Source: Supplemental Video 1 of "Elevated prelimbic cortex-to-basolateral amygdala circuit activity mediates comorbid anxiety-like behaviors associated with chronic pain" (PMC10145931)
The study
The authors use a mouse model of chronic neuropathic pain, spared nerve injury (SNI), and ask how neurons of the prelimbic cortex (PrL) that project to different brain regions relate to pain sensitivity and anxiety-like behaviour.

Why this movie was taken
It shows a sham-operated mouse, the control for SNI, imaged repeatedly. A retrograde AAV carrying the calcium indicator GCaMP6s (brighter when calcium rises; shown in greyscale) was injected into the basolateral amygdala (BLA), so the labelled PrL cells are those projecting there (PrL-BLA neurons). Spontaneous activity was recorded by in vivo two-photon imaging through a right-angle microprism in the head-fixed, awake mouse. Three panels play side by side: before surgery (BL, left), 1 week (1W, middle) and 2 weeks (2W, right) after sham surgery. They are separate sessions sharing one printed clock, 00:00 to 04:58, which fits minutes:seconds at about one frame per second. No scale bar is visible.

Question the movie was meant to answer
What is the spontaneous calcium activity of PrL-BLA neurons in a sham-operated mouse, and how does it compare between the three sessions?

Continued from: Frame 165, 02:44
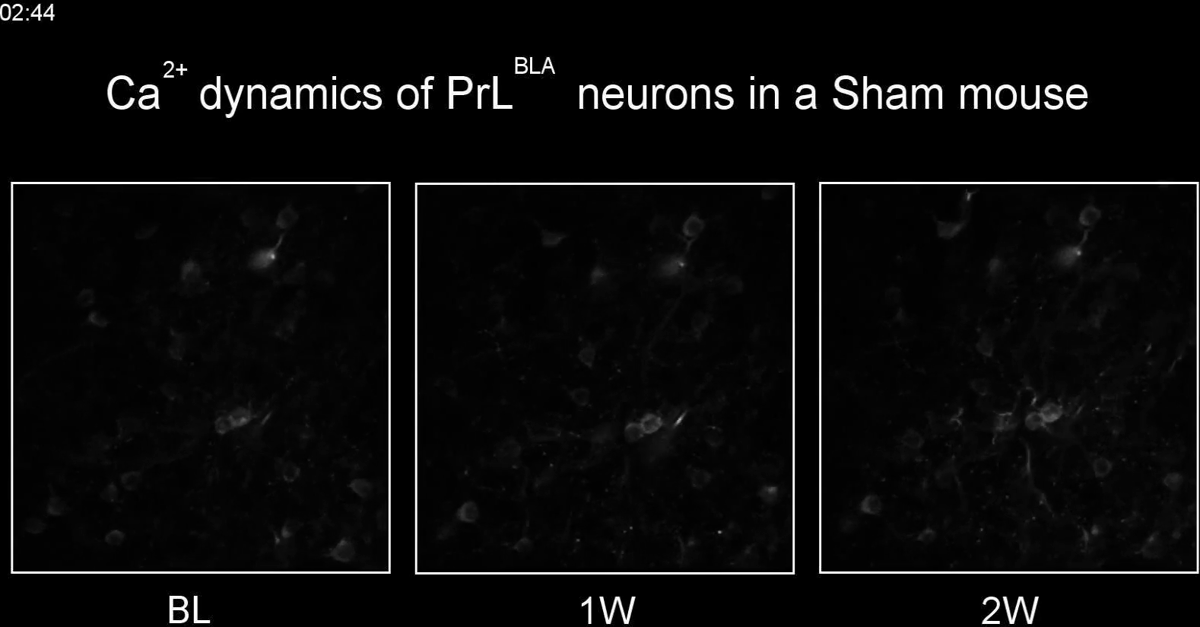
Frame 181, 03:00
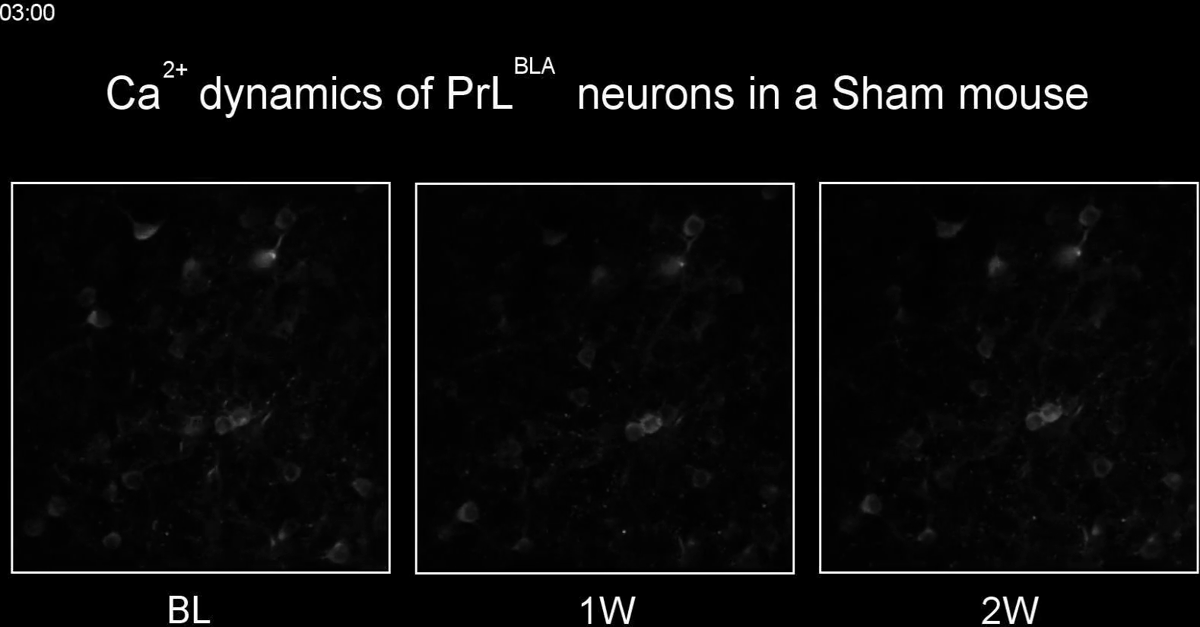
PrL-BLA neurons keep bursting, and the 1-week session shows two neighbours firing out of step. The upper-edge soma and a dendrite above it are bright at 02:47. By 02:49 that soma is dim, while the soma beside the long-dendrite neuron flares with thin processes on opposite sides, is dimmer by 02:52 and fires again at 02:53, when the left-hand soma and the ring-shaped soma left of the cluster with its branches are lit too. The upper-edge soma brightens with its proximal dendrites at 02:54-02:55 and is near background by 03:00, consistent with repeated bursts separated by calcium clearance.

At 2 weeks, the arbor around the cluster is largely dark by 02:47 but lights up even more strongly, with its ring-shaped soma, at 02:53, so that neuron burst twice within ten seconds.

At baseline, the upper-edge soma reappears by 02:47 as the tissue settles back, so its return is at least partly one of focus; it then brightens further by 02:58, which suggests firing. By 03:00 the left-hand soma is brightening again, now without an obvious displacement. The ring-shaped soma left of the cluster also brightens with its branches and descending process, strengthening its case as their parent.

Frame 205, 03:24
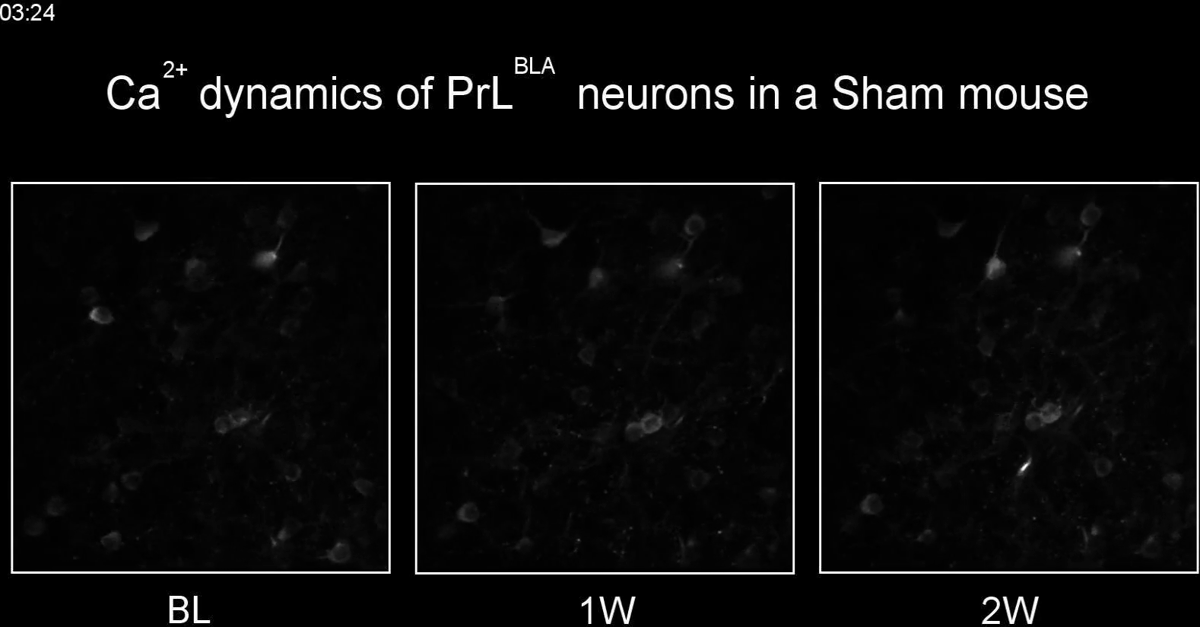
PrL-BLA neurons keep bursting repeatedly, and at baseline several cells are briefly active together as the brain probably moves again. The upper-edge soma stays bright through 03:09 and dims by 03:12. The left-hand soma is bright at 03:18, a lower-left soma at 03:19, and at 03:20 the upper-edge soma flares with a long dendrite while a lower-right process brightens. The lit dendrite marks a genuine burst in the upper-edge neuron, but its soma is fading fast by 03:24 as steady structures elsewhere dim a little, so its fall is not calcium clearance alone. The left-hand soma peaks again at 03:23; movement-related input could recruit these cells together, though behaviour is not recorded.

The baseline oblique process below the cluster brightens at 03:08, is dark at 03:12 and is bright again at 03:16 and 03:20, without the ring-shaped soma. At 2 weeks it flares at 03:17, 03:22 and 03:24, also without that soma clearly lit. It may belong to another cell or carry local calcium events.

Also at 03:24, the 2-week soma beside the long-dendrite neuron brightens with its ascending dendrite, while at 1 week the upper-edge soma, a left-hand soma and right-edge neurites are active.

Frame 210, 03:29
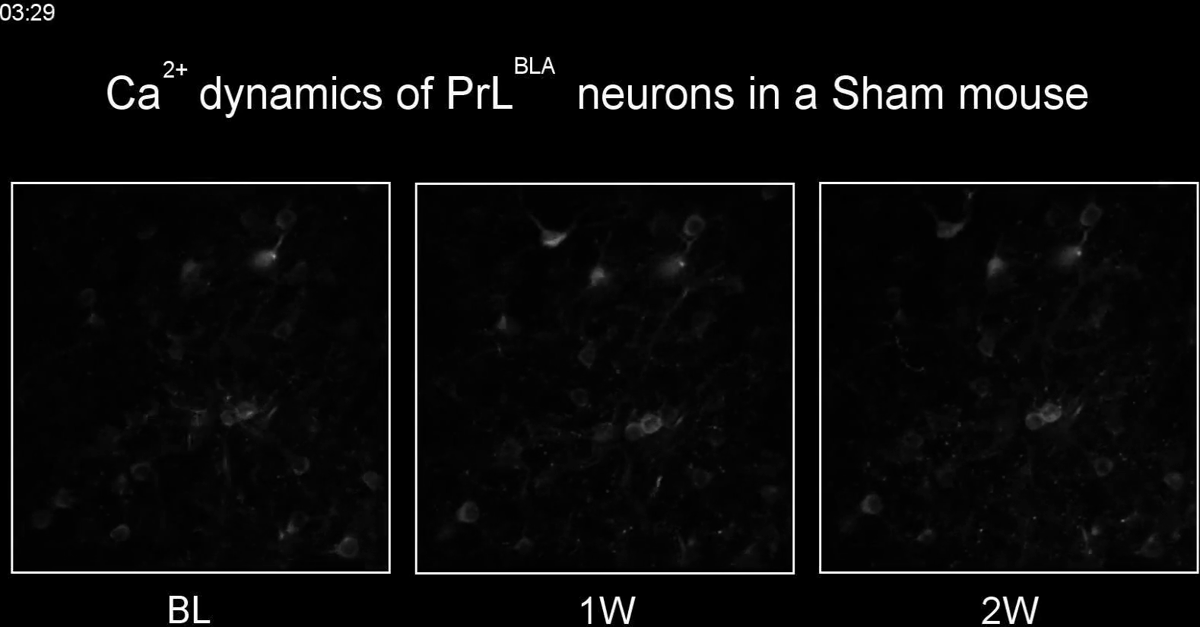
PrL-BLA neurons end one set of bursts and start another, and the 2-week cells show two neighbouring neurites working separately. The short oblique process below the cluster dims by 03:25 and is nearly gone at 03:26. At 03:28 the ring-shaped soma left of the cluster, its branches and its differently oriented descending process brighten faintly, then are gone a second later. Only the descending process therefore goes with that arbor.

The 2-week soma beside the long-dendrite neuron loses its dendritic signal by 03:25, then partly recovers by 03:28, suggesting renewed firing. The right-edge neurite flares separately at 03:27.

At 1 week, the upper-edge soma brightens gradually from 03:26, consistent with sustained firing, and its neighbour and the left-hand soma join at 03:29. At baseline, the left-hand soma decays, while the upper-edge soma sinks below its usual resting level by 03:25, as it did when the tissue was displaced before. At 03:29 the ring-shaped soma's branches and descending process light up as the whole field jolts, so a real calcium event probably coincides with a brain movement.

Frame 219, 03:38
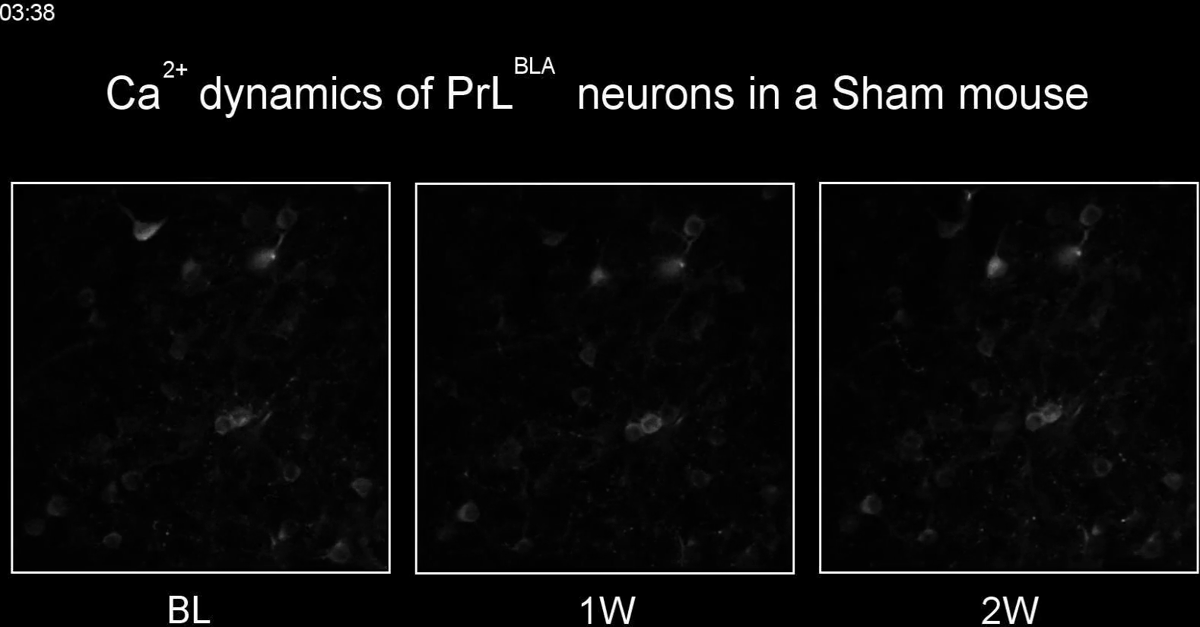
A PrL-BLA neuron in the central cluster shows a strong calcium transient. At 1 week, the cluster's left soma outshines its touching partner at 03:34, at more than twice its resting level, and is nearly back by 03:35. Its steady neighbours make a focus shift unlikely, so a brief burst is the best reading. Each clustered cell has now brightened briefly at 1 week, so these somata fire rarely rather than never.

Also at 1 week, the upper-edge soma decays gradually from 03:30 to near background, while the soma beside the long-dendrite neuron peaks at 03:35 with its ascending dendrite. The long-dendrite neuron brightens modestly in the same second, so three cells fire within about two seconds. The first cell's dendrite fades before its soma, again fitting faster clearance in thin processes.

At baseline, a right-hand soma flares at 03:34 and fades by 03:36. The upper-edge soma reappears from 03:36 and is bright with its dendrites at 03:38, probably both returning to focus and firing. At 2 weeks, that soma's counterpart dims after 03:31, and the soma beside the long-dendrite neuron brightens by 03:38. Activity remains sparse in every session.

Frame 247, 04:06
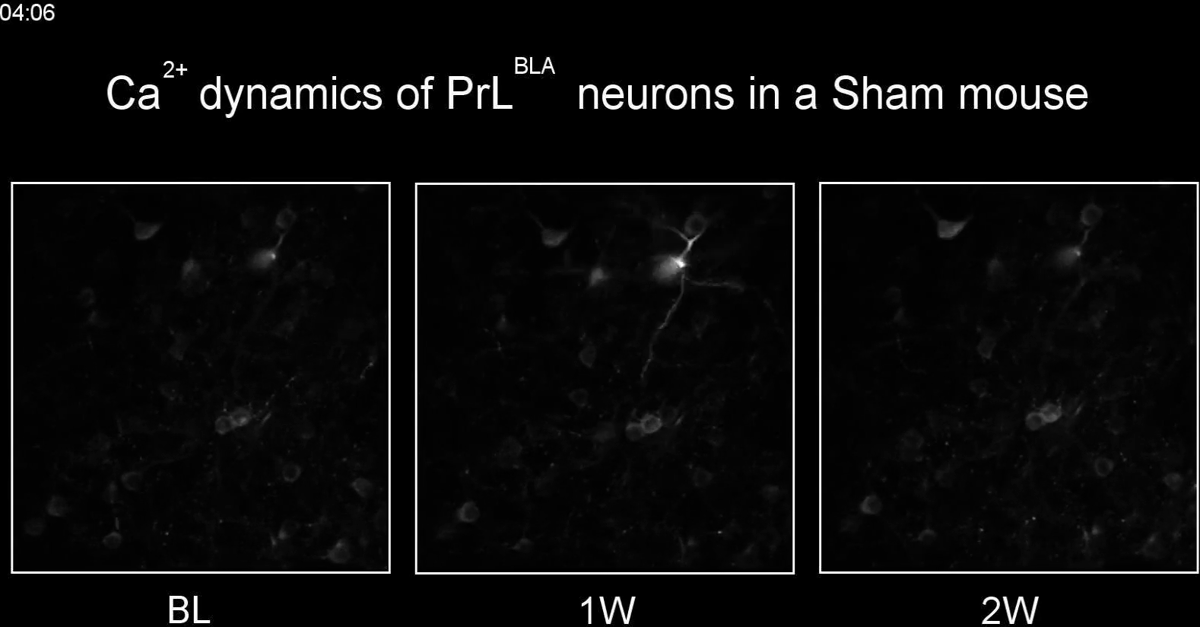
At 1 week, the long-dendrite neuron fires what is probably a strong burst, the clearest event in this stretch. It is near rest at 04:01, yet by 04:06 calcium has risen to about three times rest in its soma, with its forked ascending dendrite, a lateral branch and a long process descending toward the cluster, while the cluster stays steady. Back-propagating spikes opening calcium channels throughout the arbor would explain this; in slices of visual cortex, distal dendrites of layer 5 cells needed high-frequency firing to light up (PMC6974354). A smaller rise at 03:48 stayed mostly in the soma and nearby dendrite, as a weaker burst might. The soma beside it brightens too at 04:06.

Earlier at 1 week, the oblique process below the cluster flares alone at 03:42, and the upper-edge soma with its dendrites at 03:52. At baseline, the ring-shaped soma left of the cluster lights up with the radiating branches and descending process at 03:57, strengthening its case as their parent; all fade by 04:01.

At 2 weeks, the upper-edge soma is bright with its dendrites at 03:39. The soma beside the long-dendrite neuron is bright at 03:52 and near background by 04:06, when the upper-edge soma is bright instead.

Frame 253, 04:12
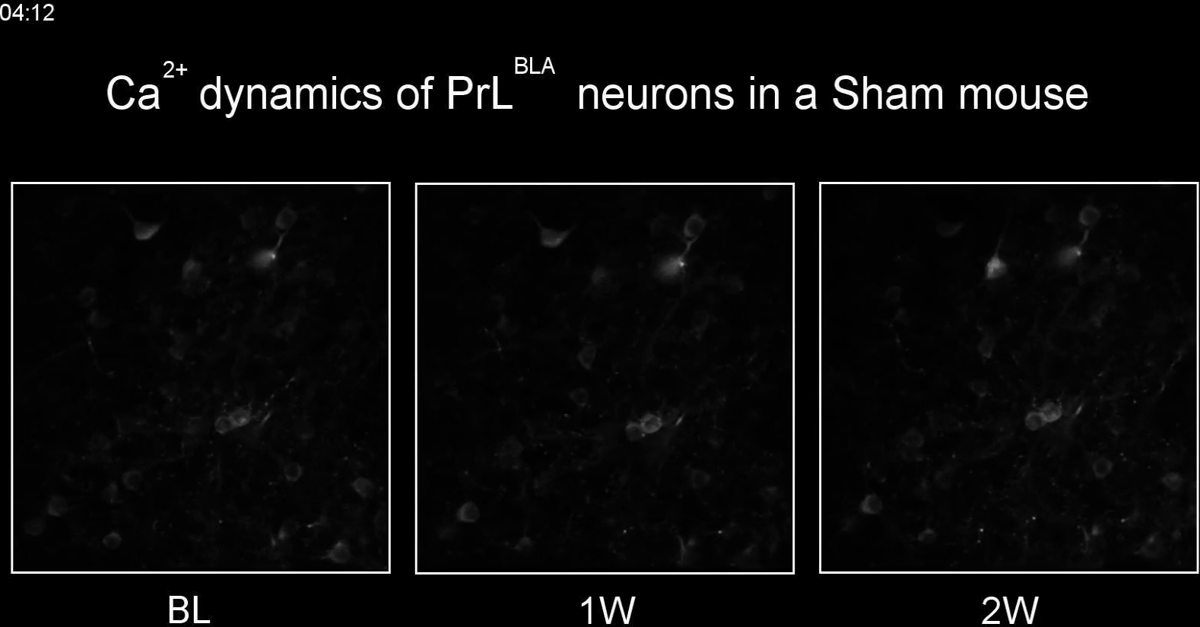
The 1-week long-dendrite neuron clears the calcium from its burst, thinnest branches first. Between 04:06 and 04:07 the descending process and lateral branch almost vanish while the soma and thick ascending dendrite stay bright; these then decline over the next few seconds. By 04:12 the soma has lost about two thirds of its rise, with a small bump at 04:11 that could be a few more spikes. Faster extrusion in thin processes probably explains the order, and the steady cluster argues against a focus shift. A short oblique process beside the cluster flares on its own at 04:07. The soma next to the long-dendrite neuron peaks at 04:09, then fades.

At 2 weeks, activity passes between two neurons: the upper-edge soma sinks to near background as the soma beside the long-dendrite neuron brightens from 04:10 and is brightest at 04:12 with its ascending process, suggesting continued or renewed firing. A beaded left-hand neurite appears at 04:11, possibly an axon with varicosities, and the right-edge neurite is active too. Baseline is comparatively quiet, its right-edge neurite having faded.

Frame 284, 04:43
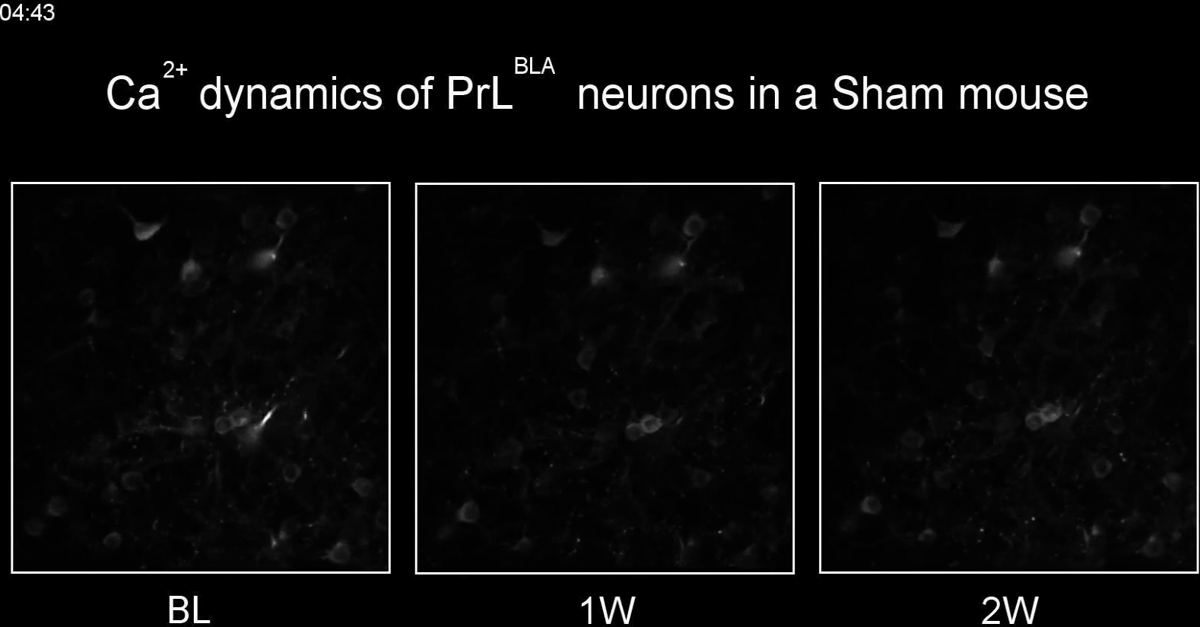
At baseline, two PrL-BLA neurons beside the central cluster are probably active together, with calcium rising through several dendrites at once. At 04:43 a thick oblique process flares, a blurred glow appears at its base, and branches light up on the far side of the cluster, while the cluster's own somata stay steady. This repeats the 00:44 layout, so one neuron probably burst both times, and the glow is probably its soma just outside the focal plane. The ring-shaped soma left of the cluster and its own short branches are faintly lit as well.

Before that, baseline activity was brief and scattered: the right-edge neurite flares at 04:17 and the short oblique process below the cluster at 04:22, each nearly gone by the next view.

At 2 weeks, the soma beside the long-dendrite neuron is dim by 04:22 and brighter at 04:28, then the upper-edge soma flares at 04:32 and more strongly at 04:37, fading by 04:43. At 1 week, descending processes light up at 04:38 without the ring-shaped soma, and at 04:40 the left-hand soma flares while the upper-edge soma brightens with its dendrites. Firing remains sparse and recurrent in every session.

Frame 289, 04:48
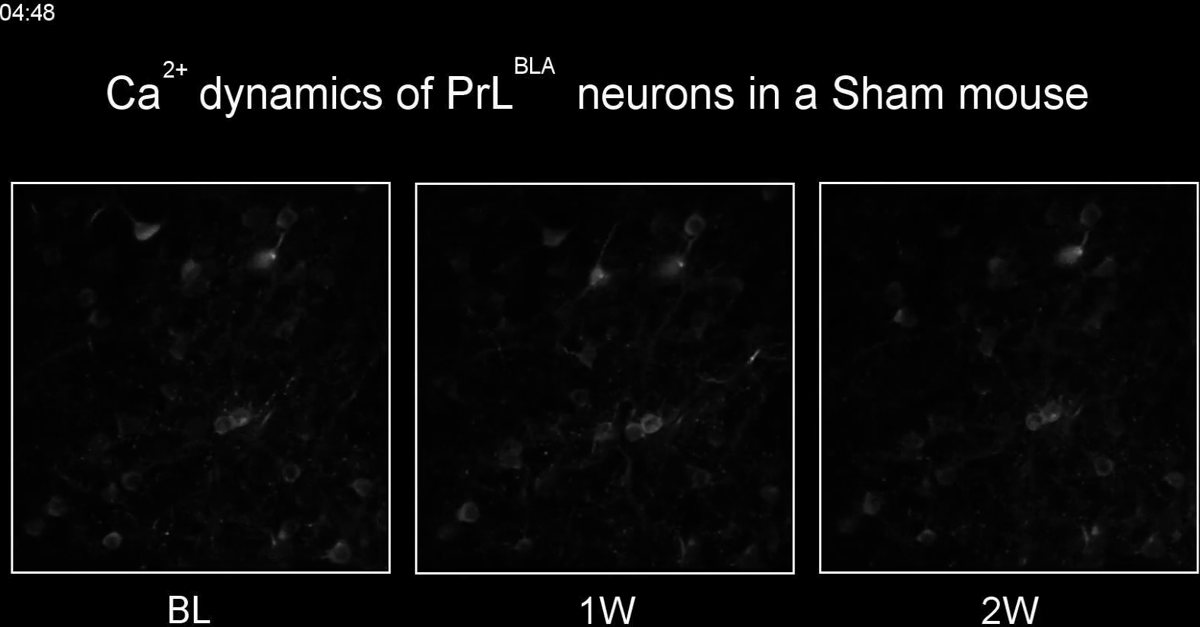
PrL-BLA neurons hand activity on again, and the baseline event separates into its two cells. The thick oblique process stays bright through 04:44 and dims at 04:45, just as the ring-shaped soma's branches and two descending processes sharpen; nearly all are gone by 04:46. One arbor would not be expected to gain calcium in some dendrites while its trunk clears, so two neurons ended their events out of step.

At 2 weeks, a left-hand soma flares with thin processes at 04:44 and fades by 04:47, probably the counterpart of the left-hand cell active at baseline. Over the same seconds the upper-edge soma sinks below its usual level, the soma beside the long-dendrite neuron goes flat and blurred, and steady small puncta fade. A slow axial shift of the tissue probably explains these losses, so they need not mean silence. The left-hand cell also flared during displacements at baseline, which again hints at a link with movement.

At 1 week, the soma beside the long-dendrite neuron is dim until 04:47, then bright with its ascending dendrite at 04:48, suggesting a fresh burst. The ring-shaped soma left of the cluster and a right-edge neurite brighten too, from shared input or coincidence, while the cluster stays steady.

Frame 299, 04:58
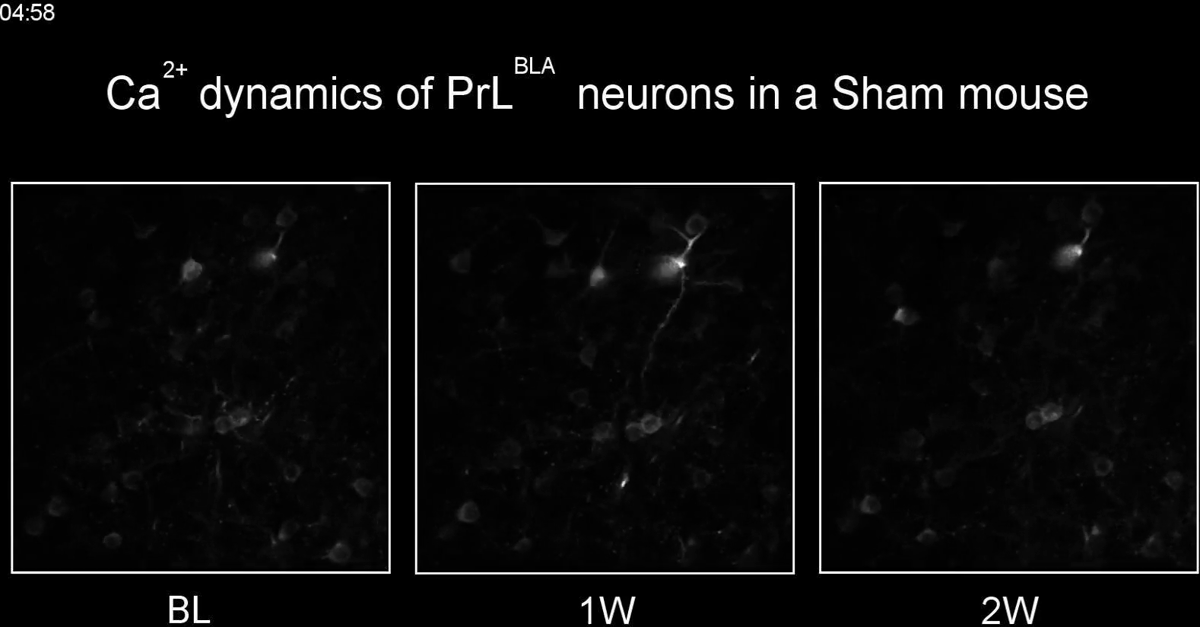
At 1 week, the long-dendrite neuron bursts again and ends the movie with calcium throughout its arbor. It is near rest at 04:50, its soma first rises at 04:56, and by 04:58 the soma, forked ascending dendrite, lateral branch and descending process are all bright. The same branches lit at 04:06, so strong bursts probably repeatedly invade this tree. The soma beside it rises with it at 04:56 and 04:58, and the oblique process below the cluster flares too, so several structures are briefly active together.

At 2 weeks, with the tissue still displaced, the left-hand soma fires its largest burst: thin dendrites light up at 04:54, the soma peaks at 04:55 and is at half by 04:58. The long-dendrite neuron brightens at 04:56 with a descending branch and stays bright.

At baseline, the upper-edge soma fades by 04:51. By 04:58 the soma beside the long-dendrite neuron is bright, and the radiating branches light up with a faint ring-shaped soma left of the cluster, again supporting it as their parent.

Across the sessions, firing stays sparse, largely asynchronous and recurrent in many of the same cells. The upper-edge neuron produced about six transients a minute in each session, and no overall rise or fall follows sham surgery, though single cells vary.

